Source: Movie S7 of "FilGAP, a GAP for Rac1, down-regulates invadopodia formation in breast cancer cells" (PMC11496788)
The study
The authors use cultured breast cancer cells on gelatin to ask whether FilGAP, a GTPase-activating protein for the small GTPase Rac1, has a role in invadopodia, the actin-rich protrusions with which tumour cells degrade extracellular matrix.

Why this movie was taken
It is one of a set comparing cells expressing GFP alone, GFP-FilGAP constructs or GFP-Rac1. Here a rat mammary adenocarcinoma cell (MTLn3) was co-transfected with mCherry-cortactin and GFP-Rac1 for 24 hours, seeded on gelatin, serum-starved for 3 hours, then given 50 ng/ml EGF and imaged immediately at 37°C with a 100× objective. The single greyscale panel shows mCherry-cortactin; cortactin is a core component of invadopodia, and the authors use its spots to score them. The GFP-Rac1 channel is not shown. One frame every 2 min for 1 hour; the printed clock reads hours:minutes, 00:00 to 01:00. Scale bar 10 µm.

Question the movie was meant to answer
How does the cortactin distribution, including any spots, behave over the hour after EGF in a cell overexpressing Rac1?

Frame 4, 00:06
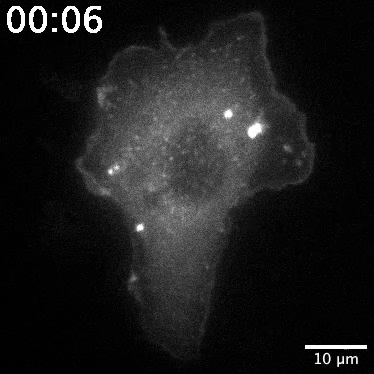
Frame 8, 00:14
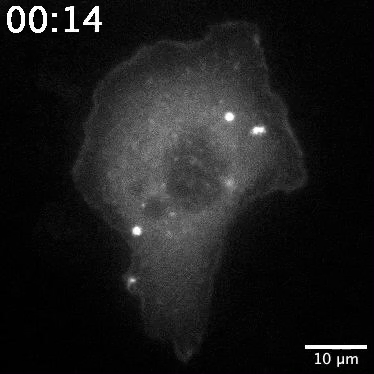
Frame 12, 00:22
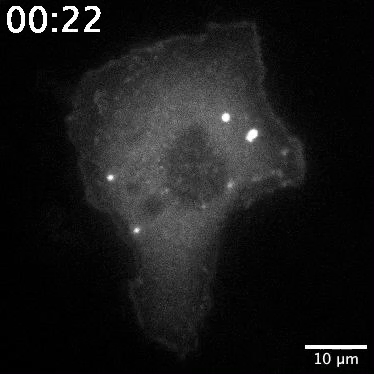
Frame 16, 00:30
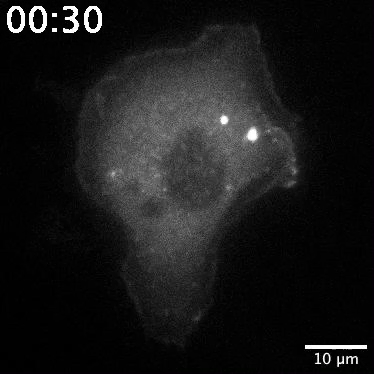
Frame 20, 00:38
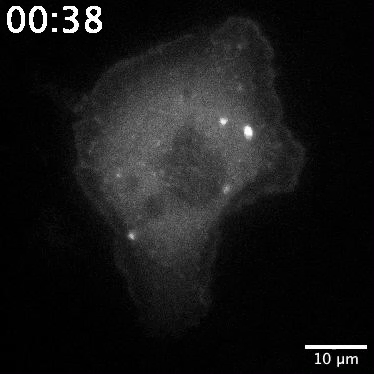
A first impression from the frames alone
Two flickering sites seem to lie on one persistent linear track that itself sometimes fills with cortactin. Seen: the close pair at 00:06, the wider pair at 00:28, 00:34-00:36 and 00:44-00:50, and the elongated streak at 00:40 all share nearly the same axis. A faint bridge joins the two spots at 00:48-00:50, and at 00:30 a single weak spot sits between the two places. The notes treat these as two independent seeds and do not explain the conserved axis, the bridge or the mid-way spot. Established: invadosomes can form along fibres, and cortactin/Arp2/3 can also assemble on tubules or propel vesicles. Inference: the sites may be two nucleation points on one linear element, such as a stress fibre end, a long adhesion, a membrane tubule or a ridge in the gelatin. Actin assembly or cargo could then pass between them, which would explain the out-of-step firing. Caveats: the pair is closer together at 00:06 than later, and a frame every 2 min cannot show any transfer.

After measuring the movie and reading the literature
Two flickering cortactin spots joined by faint rim
At one place in one tumour cell given EGF, two flickering spots of an invasion-related protein are joined by faint signal that, in 3 of 7 tested frames, clearly runs around a dim middle like a small oval instead of along a single line.

What cannot be decided comes first. With one cortactin channel and a frame every two minutes, the movie cannot show what the structure is, whether one object persists, or whether anything passes between the two spots. It is also one site in one cell: none of five other movies held a convincing second example, and one of those (S4) had no suitable spot pair.

The first reader noticed two flickering cortactin spots on the left flank of a Rac1-overexpressing cell that share an axis, are sometimes bridged and once form a streak, and suggested one linear track. The axis is real, 24-40° in 8 of 8 doublet frames, but two nearly fixed places would give that anyway. The streak at 00:40 is real too, at 44°.

The bridge is more informative. In 3 of 7 tested doublet frames (00:34, 00:46, 00:50) the mid-point is clearly dimmer than points half a micrometre to either side, so the bridge is two rails around a dimmer middle. The seven-frame mean exceeded every one of 400 sets of synthetic spot pairs, and a video codec did not produce such rails. With the lower focus alone, extra signal points at 30-45°, roughly toward the other place, in 10 of 11 frames.

Against this: 00:28 and 00:44 show no significant rim; 00:36 has a rim without a clear dim middle; at 00:48 the centre is as bright as the rails; at 00:06 the bridge lies on the axis. The middle is not darker than expected background. The template was chosen after seeing the images, the synthetic spots lacked the wide skirts of real ones, the direction test does not show hollowness, and its control was spoiled by the cell edge. I put a real hollow rim at this site at about 0.7.

The reading I keep is narrow: here the two spots probably cap one small oval of about 2.5 by 1 µm, not a line. A coated membrane compartment, a small ventral rosette, or a two-edged fold would all fit, and nothing measured separates them.

The nearest paper I opened describes ventral cortactin rosettes induced by EGF or active Rac1 in breast cancer cells, but these expand as waves and vanish within minutes. What remains new is a small oval of stable size with foci recurring at its ends, seen once. The source paper shows this cell for ten minutes only, with one arrowhead at this site, and counts new spots per cell; the passages and figures I checked do not describe the pair. Fast TIRF with actin, Tks5, a membrane or fluid marker and labelled gelatin would decide.

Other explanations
1. Two independent neighbouring invadopodia: explains the axis, flicker, and f15 and f23; does not explain the rails in f18, f24 and f26 or the one-sided signal around the lone focus; about 0.12. 
2. Single line (first reader): would be brightest ON the axis. f18, f24 and f26 show the reverse; f4 and perhaps f25 fit a line, but f4 spots are close enough to overlap. About 0.12. 
3. Codec ringing, optical halo or chance pattern: no false rims in synthetic encodes; a symmetric halo does not predict one-sided signal. The original resizing and real spot skirts were not tested; about 0.06. 
4. Travelling signal between the sites: compatible with the streak and mid-way spot, untestable at 2 min per frame; not exclusive of the above.

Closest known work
NEAREST OPENED: PMC4370635 (a large part read). EGF or active Rac1 induces ventral cortactin rosettes in MDA-MB-231 cells on gelatin; on collagen, cortactin begins in linear structures that expand as waves; WASH marks cortactin-positive endosomal puncta. Same: cortactin rings, EGF, Rac1, breast cancer cells. Differs: those rosettes expand outward and disassemble in minutes; here one small oval of stable size is seen intermittently at one site for tens of minutes, with bright foci at its ends. Only that geometry and recurrence is left as new, in one example. 
PMC10108171 (opened, a check, passages): invadopodia that dissipate and re-form elsewhere, or move sideways; Cdc42 rings around actin cores; no two-pole oval in the passages read. 
NOT OPENED, search-result openings only: PMC5483015 (actin shell around a basal membranous compartment, IQGAP1; may be closer), PMC8236918 and PMC8590015 (macropinosomes), PMC5765046 (podosome rosette fission), PMC10709148 and PMC6814785 (invadosomes on collagen fibrils).

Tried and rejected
Single on-axis line: contradicted in f18, f24 and f26, not in f4 or clearly in f25. Overlap of two spot skirts: rejected for the pooled data and f18, f24, f26; not rejected for f15 and f23. H.264 ringing: not reproduced. Symmetric halo: one-sided signal in 10 of 11 frames, but without a usable control, since the lower spot was spoiled by the cell edge. Vacuole excluding cytosolic signal: the centre is not darker than the null, so no support. Drift registration was noisy as the cell rounds up late, so strict fixity of the sites is not claimed. Repeats elsewhere: none convincing.

